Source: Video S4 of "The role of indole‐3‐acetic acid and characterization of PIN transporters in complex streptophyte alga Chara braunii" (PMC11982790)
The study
The authors examine how the green alga Chara braunii responds to the auxin indole-3-acetic acid (IAA), and study two of its homologs of the PIN auxin efflux carriers.

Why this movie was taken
It belongs to a set of five on cytoplasmic streaming in branchlet internodal cells: solvent (DMSO), IAA at 0.1 and 1 µM, and benzoic acid (BA) at 0.1 and 1 µM. This one is 0.1 µM BA; in the study's companion phosphorylation experiment BA served as a control for the general effect of an aromatic acid. A thallus tip with a whorl of branchlets was cut from a 3-week-old culture, rested 15 min in its medium, then placed on a slide in a drop of Chara medium with BA. Filming began 1 min after treatment. Single panel, apparently colour transmitted light; no fluorescent marker is mentioned. For the analysis, velocities were tracked by hand over 10 s. Frame interval and scale are not given, and no clock, label or scale bar is visible in the frames supplied.

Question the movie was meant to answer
What does cytoplasmic streaming in the branchlet internodal cells look like, and how fast is it, shortly after 0.1 µM benzoic acid is added?

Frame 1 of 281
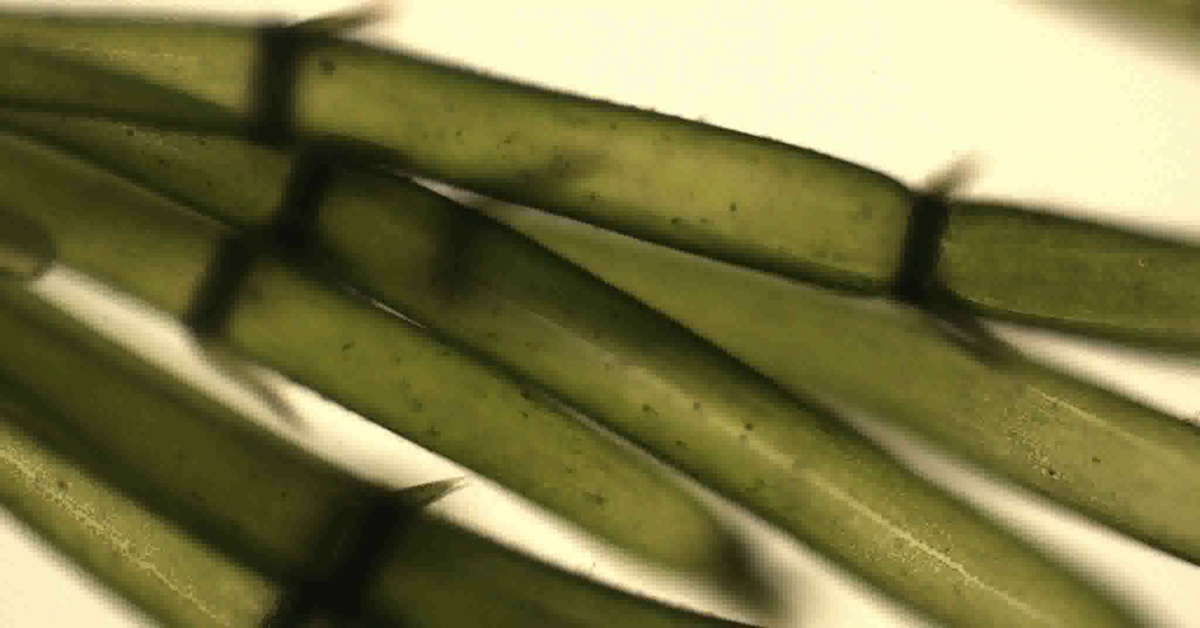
Each branchlet of this Chara thallus is a chain of giant, multinucleate internodal cells joined at nodes, the dense cross-bands bearing pointed bract cells. *C. braunii* lacks a cortex, so we look straight into the internodal cells. Their green comes from chloroplasts fixed in the stationary cortical cytoplasm. The pale lengthwise line in several cells is most likely the neutral line, a chloroplast-free strip separating the upward and downward streams.

In characean cells generally, polar actin bundles lie on the inner face of the chloroplast files, and a very fast class XI myosin walks along them, pulling organelles and endoplasmic reticulum. The surrounding endoplasm is dragged along in a rotating belt around the central vacuole, mixing solutes over distances too long for diffusion alone. The experiment asks how this motor-driven flow looks soon after 0.1 µM benzoic acid, an aromatic acid without IAA's established auxin role, so that a general acid effect can be told from an auxin response.

About a minute into treatment, the internodes look intact and turgid, with full outlines and an evenly green chloroplast layer. Small dark bodies in or on the cells may be endoplasmic inclusions useful as flow tracers, though some could be surface particles. One frame cannot show whether streaming is running, or how fast.

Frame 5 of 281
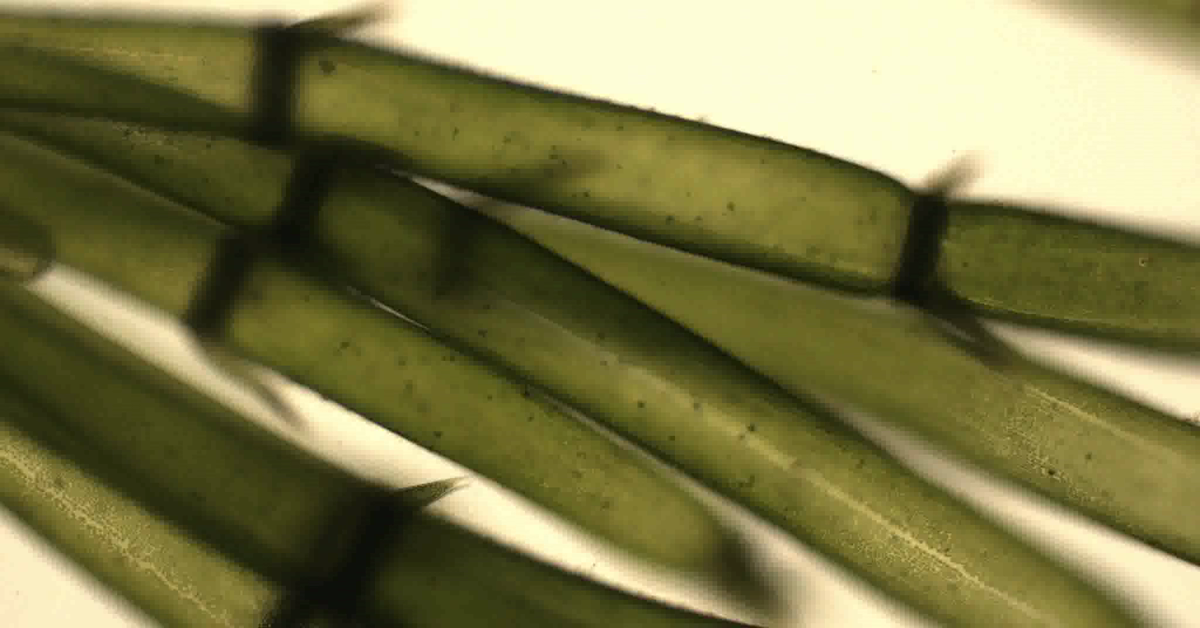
Cytoplasmic streaming is already running in several internodes. In the cell with the clearest pale line, dark bodies on one side shift toward the presumed whorl base by about a twentieth of the cell's width in four frames, while one just across the line moves the opposite way less than half as far and one almost on it barely shifts. In the uppermost branchlet, bodies along the two flanks also move in opposite directions, by similar steps. The nodes, walls and pale line stay put, so thallus drift cannot explain the motion. Opposed movement is what a rotating belt should give, and it strengthens the neutral-line reading.

The steps grow with distance from the line, probably because opposing streams cancel there and myosin drives the flow fully only farther out. A body beside the basal node of the uppermost branchlet does not move over this short interval, which cannot show whether it is fixed. Fine granules come and go with video compression, and four frames cannot reveal any benzoic acid effect.

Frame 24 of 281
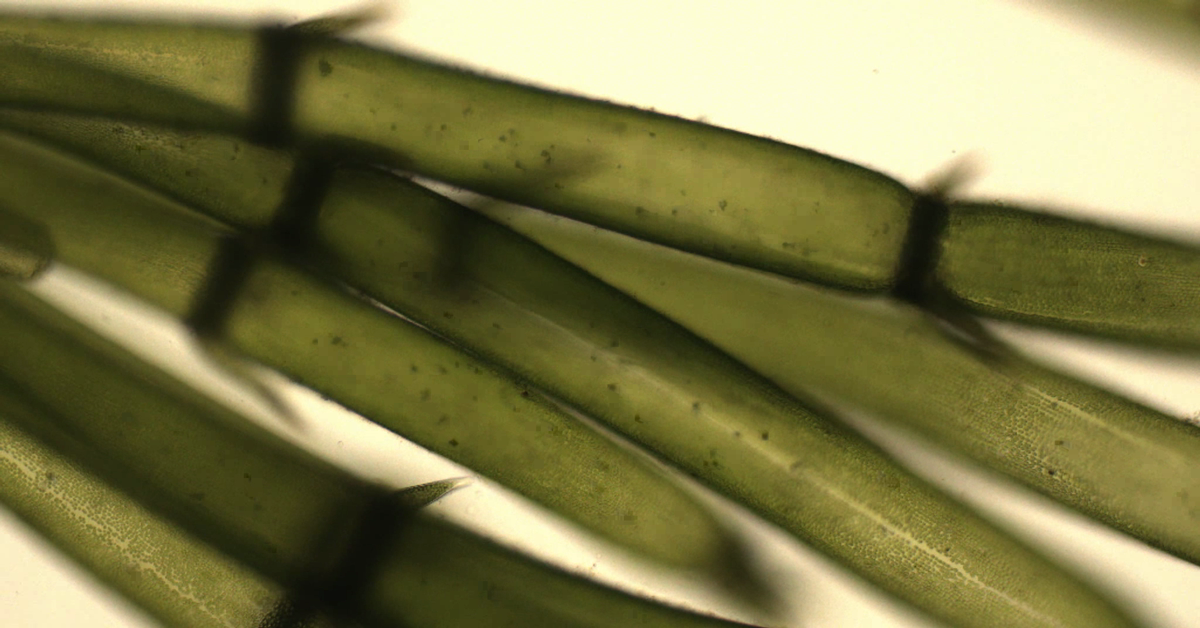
Rotational streaming is now clear and sustained in four internodes. In the one with the neutral line, bodies on one side travel steadily toward the presumed whorl base, by a quarter to a third of the cell's width, while those just across the line move the other way by about a tenth and one on the line stays put. The bodies farther from the line go faster, which supports shear near it, probably because oppositely directed actin bundles drive flow on either side.

The uppermost branchlet shows both arms of its belt: bodies along one flank move tipward and those along the other baseward, each by about a quarter of the cell's width, while mid-cell bodies lag well behind. The shorter branchlet streams tipward over much of its face at a similar pace, with a return stream toward its base, and bodies in the internode partly behind go baseward.

No pause or progressive slowing appears, so myosin-driven flow persists under benzoic acid. Flank bodies are the ones that report stream speed; those near a neutral zone understate it.

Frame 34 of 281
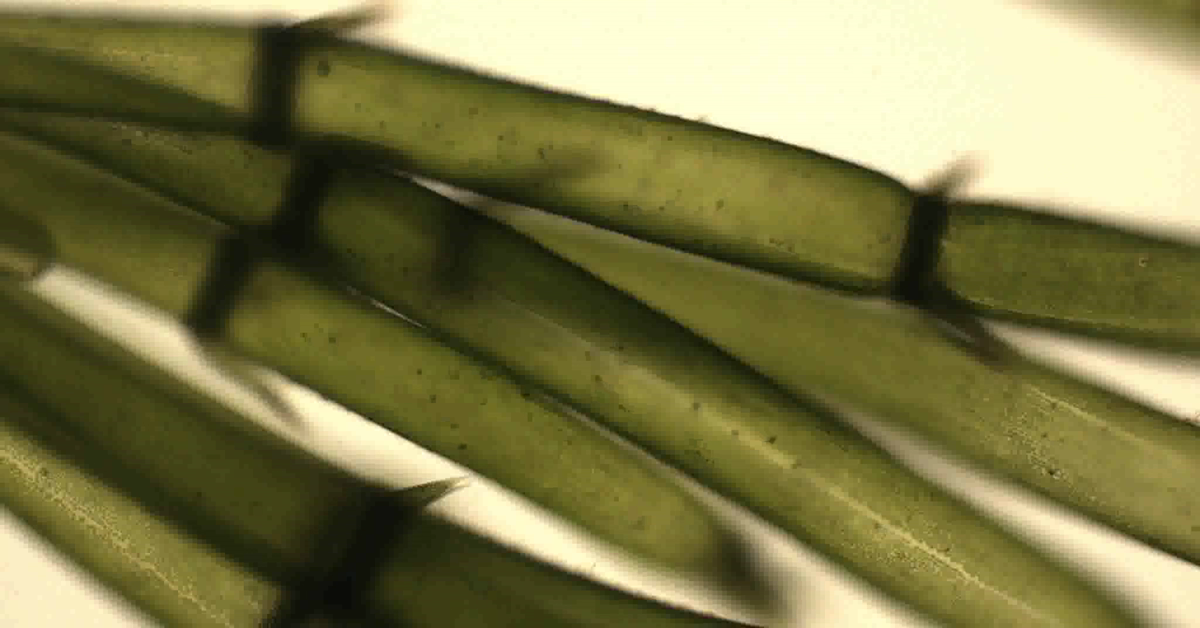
Myosin-driven rotational streaming continues at an unchanged pace. In the internode with the neutral line, bodies well to one side drift toward the presumed whorl base by about an eighth of the cell's width, while those just across the line move the other way less than half as far. The body on the line still holds its place, as expected where the two streams cancel. In the uppermost branchlet, one flank carries bodies tipward and the other baseward by about a tenth of a width each, and mid-cell bodies hardly move.

A third internode, the neighbouring shorter branchlet, clearly streams too. Bodies over much of its length advance tipward by about an eighth of its width, and a small one near its base goes baseward by a tenth, while the wall and a body at its edge stay put.

Directions are unchanged and no cell stops, so the actin tracks probably keep their polarity and the motors stay active. Ten frames without a scale or control cannot reveal a modest benzoic acid effect on speed.

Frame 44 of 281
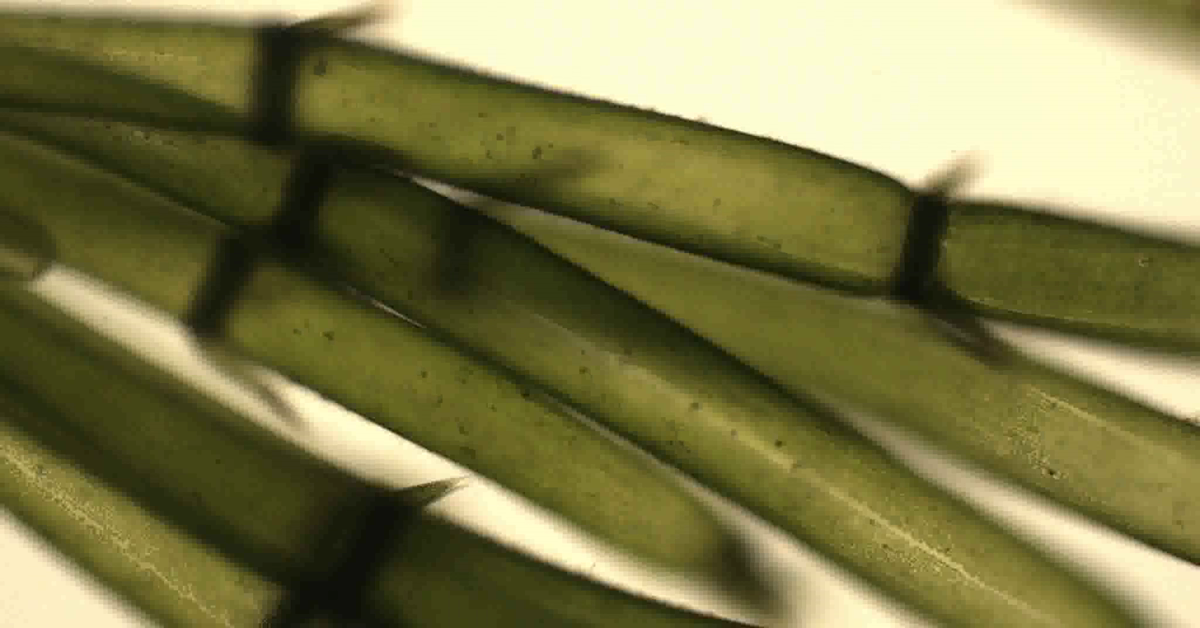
Rotational streaming in the uppermost branchlet runs evenly in both arms. Bodies along one flank continue baseward and those along the opposite flank go tipward, each by roughly an eighth of the cell's width, while mid-cell bodies barely move. Since the wall and the nodes hold still, this opposition is internal flow. It suggests that the slow mid-cell bodies lie near a neutral zone facing us. Underneath, actin bundles of opposite polarity on the two sides of the cell probably send the same myosin in opposite directions, forming one continuous belt around the vacuole.

The internode with the visible neutral line keeps its opposed drift, faster away from the line than beside it. The shorter branchlet shows both directions as well: bodies over its middle move tipward by about an eighth of its width and a small one near its base moves toward the basal node by about a tenth.

Flow continues without a visible stop or reversal under benzoic acid. These short paths still cannot exclude a modest change in speed.

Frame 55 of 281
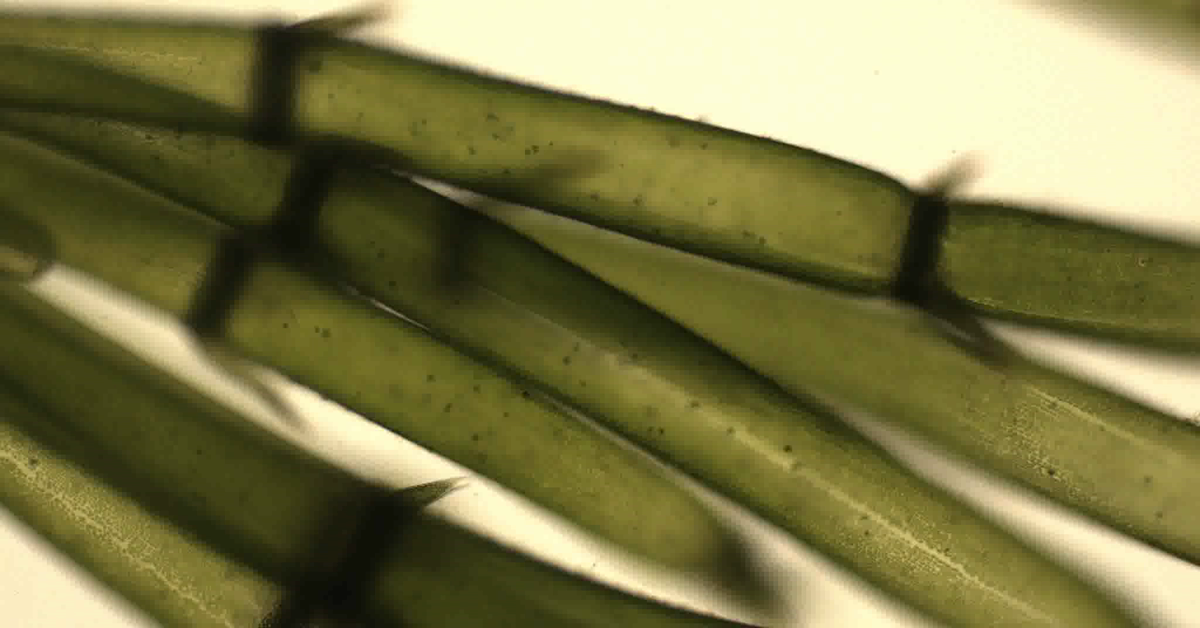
Rotational streaming in the shorter branchlet now shows graded flow near its basal node. A small body there moves toward the node by about a tenth of the cell's width, while a larger one beside it goes only about a third as far, and bodies farther along the cell move tipward by an eighth or more. The node itself and a body at the side wall stay fixed. In characean cells generally, actin cables curve around at the cell end, so the belt turns there instead of stopping. No body is seen making that turn here.

The internode with the visible neutral line keeps its drift, about a sixth of its width baseward on one side and less than half that tipward just across the line. In the uppermost branchlet, the two flanks carry bodies about a seventh of a width in opposite directions. The dark body beside its basal node, which looked fixed at first, has edged toward the node, so it is probably loose in a slow corner of the flow.

No visible pause or reversal occurs, so myosin is probably still pulling along polarised actin with benzoic acid present.

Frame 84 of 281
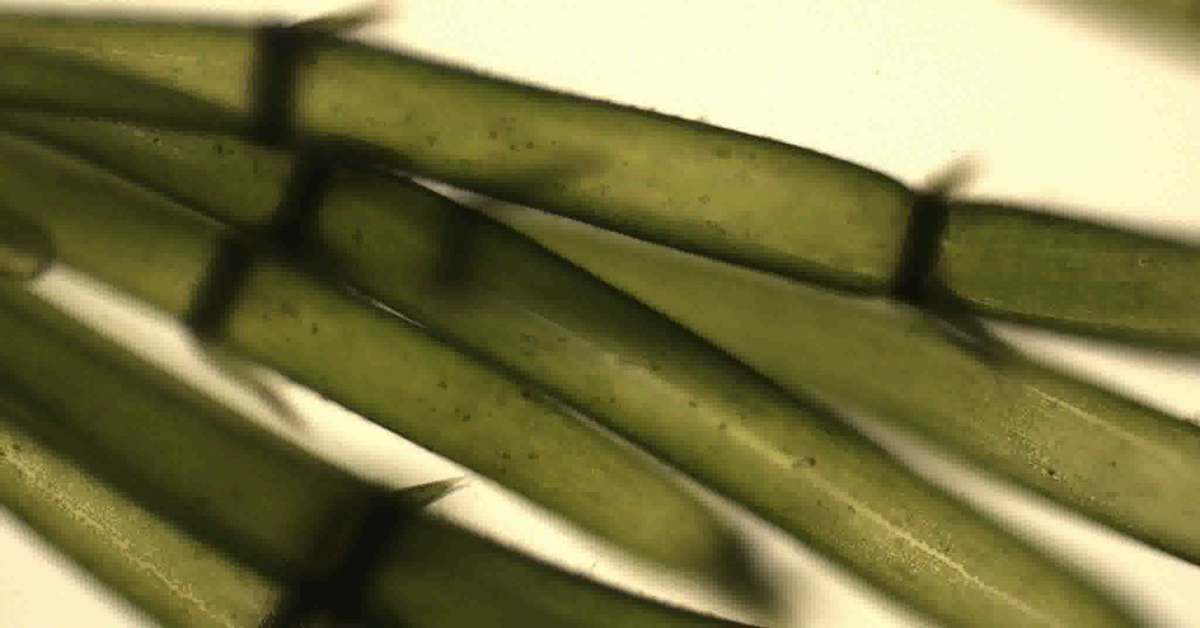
Myosin-driven rotational streaming continues in both directions over this longer stretch, which sharpens the speed profile around the neutral line. In the internode that shows it, a pair of bodies well to one side moves toward the base by nearly half the cell's width. Two bodies close to the other side of the line go tipward by about a fifth to a quarter, while one between the streams stays put. Bodies at similar distances moving together are better explained by shared flow than by individual wandering. The slower pace beside the line probably reflects shear where oppositely polarised actin bundles adjoin.

In the uppermost branchlet, bodies along one flank move baseward by about a third of a width and along the opposite flank tipward by about two-fifths, and mid-cell bodies hardly shift. The shorter branchlet runs as strongly: bodies go tipward by a third to a half of its width, and a smaller one near its base goes baseward by about a fifth.

No stream stops, reverses or progressively slows, so benzoic acid is not visibly blocking the motors, although a modest effect cannot be tested here.

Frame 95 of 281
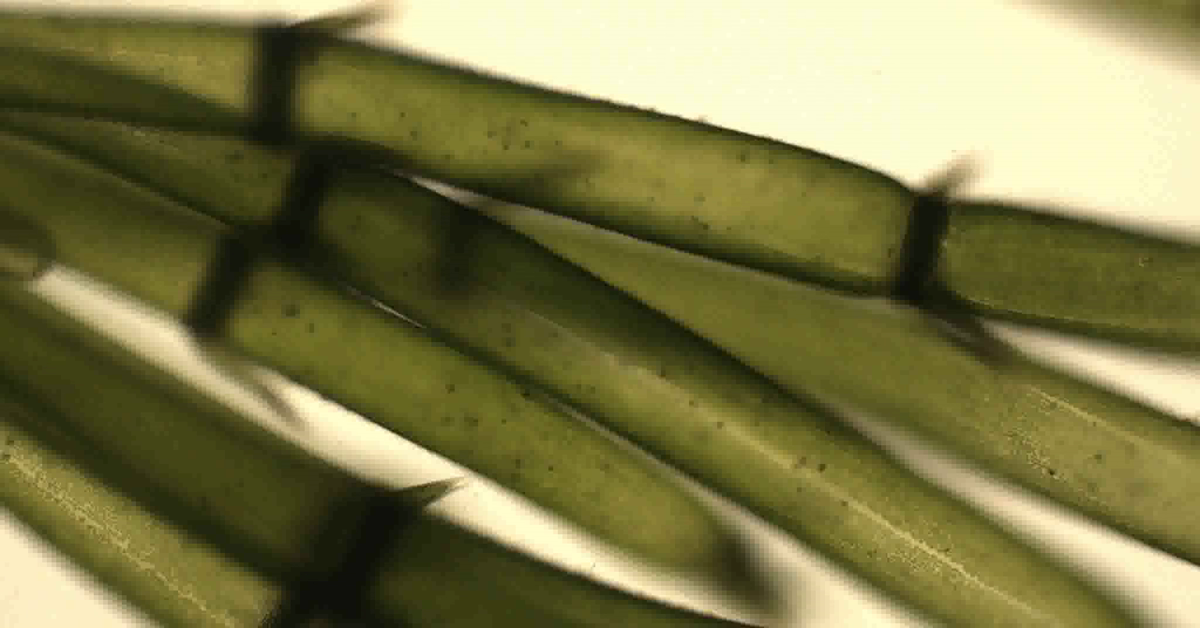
Rotational streaming carries on in the uppermost branchlet, where the tipward arm runs slightly ahead of the baseward one. A pair of bodies near one flank moves together toward the tip by about a sixth of the cell's width. Toward the opposite flank, bodies move baseward by about a tenth, and those nearer mid-cell barely shift. This graded, opposed motion fits shear across a neutral zone facing us, so the pace of each body probably reflects its distance from that zone more than a difference in myosin activity between arms. One body has been carried right up to the end wall at the tip-side node.

In the internode with the visible neutral line, bodies beside it move tipward past others that stay put. A fourth internode, partly behind it, streams as well: bodies drift baseward by an eighth to a sixth of its width past a fixed granule.

No stream visibly stops, so actin–myosin transport evidently continues under benzoic acid. A modest change in speed still cannot be judged without a scale and a control.

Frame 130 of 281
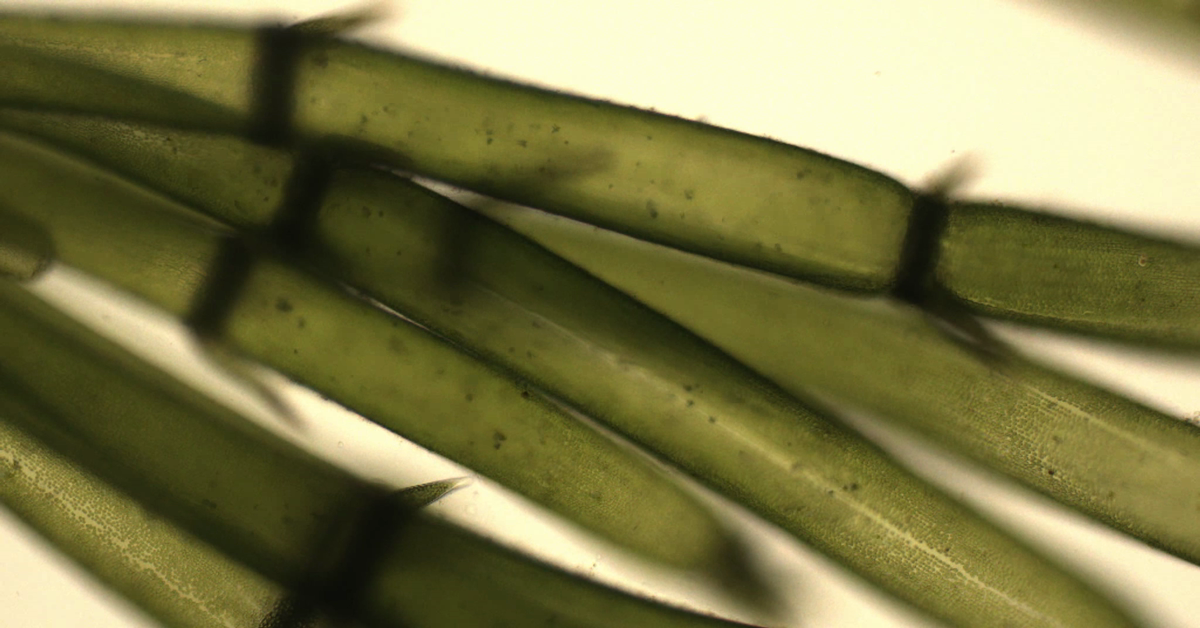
The rotating belt in the uppermost branchlet turns at its tip-side end. A body that had been carried up to the end wall now travels along it, by about a quarter of the cell's width, toward the flank where flow runs baseward, as expected if actin bundles curve round the cell end. Away from the ends, a body near one flank travels tipward by about half the cell's width and those toward the opposite flank go baseward by roughly two-fifths. Such near balance is expected in a closed cell, where cytoplasm carried one way must return in the other stream. The mid-cell lag again fits cancellation between opposed flows, and one body that had stayed put there has begun to drift tipward, so it was not anchored.

In the internode with the neutral line, a body on one side moves tipward about twice as far as another moves baseward just across it, while the one between holds still. In the shorter branchlet, a larger body moves tipward toward the level of the fixed wall body.

The motion is even, without visible pauses, so myosin probably keeps pulling under benzoic acid.

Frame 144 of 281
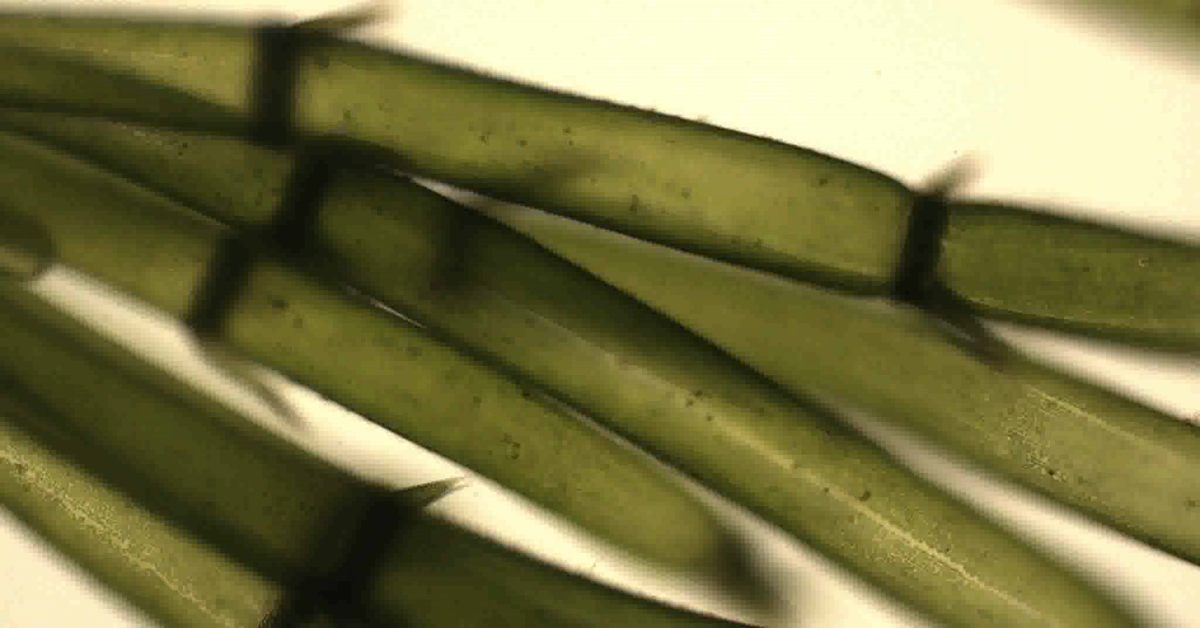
Rotational streaming holds its pace in the uppermost branchlet. A body near one flank goes tipward by nearly a fifth of the cell's width, while a pair and a single body toward the other flank go baseward by roughly a sixth, and a body between them stays put. Allowing for the shorter interval, these steps per frame match the last stretch, so force from myosin along oppositely polarised actin has probably not changed measurably.

In the internode with the neutral line, bodies beside it shift tipward by amounts from under a tenth to about a sixth of the cell's width, depending on their distance from it, while one on the line stays in place. The larger body in the shorter branchlet also moves tipward past the level of the fixed wall body, by about a seventh of a width.

In characean cells generally, an action potential raises cytosolic calcium and abruptly halts streaming, which takes minutes to recover (PMC4958633). No such arrest shows here, so neither handling nor benzoic acid visibly triggered one in these cells. Steady flow cannot exclude a slowdown established before filming.

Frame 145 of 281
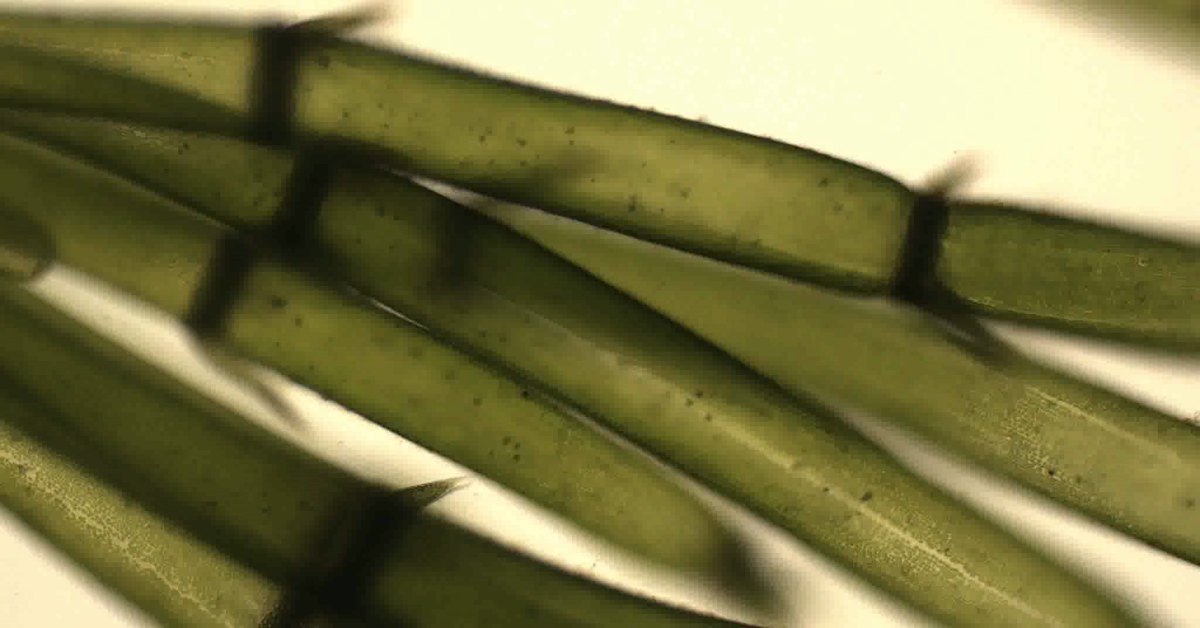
Rotational streaming shows no measurable advance over this single frame. Even a body in the main streams should cover only one or two hundredths of a cell's width, and the followed bodies in the uppermost branchlet and beside the neutral line hold their places within that limit. This says nothing about a pause.

Many small granules become distinct at once in several internodes, and chloroplast texture sharpens beside the neutral line. So many cells cannot have gained inclusions together, so this is probably a refresh of the compressed picture. It still bears on the biology: slow bodies, including the one between streams, remain where they were, so they were not leftover image traces and are real material, probably in slow cytoplasm near the neutral zone. The fine granules seen in the earlier sharp stretches kept pace with the larger bodies beside them, so the larger tracers do not seem to lag the myosin-driven stream.

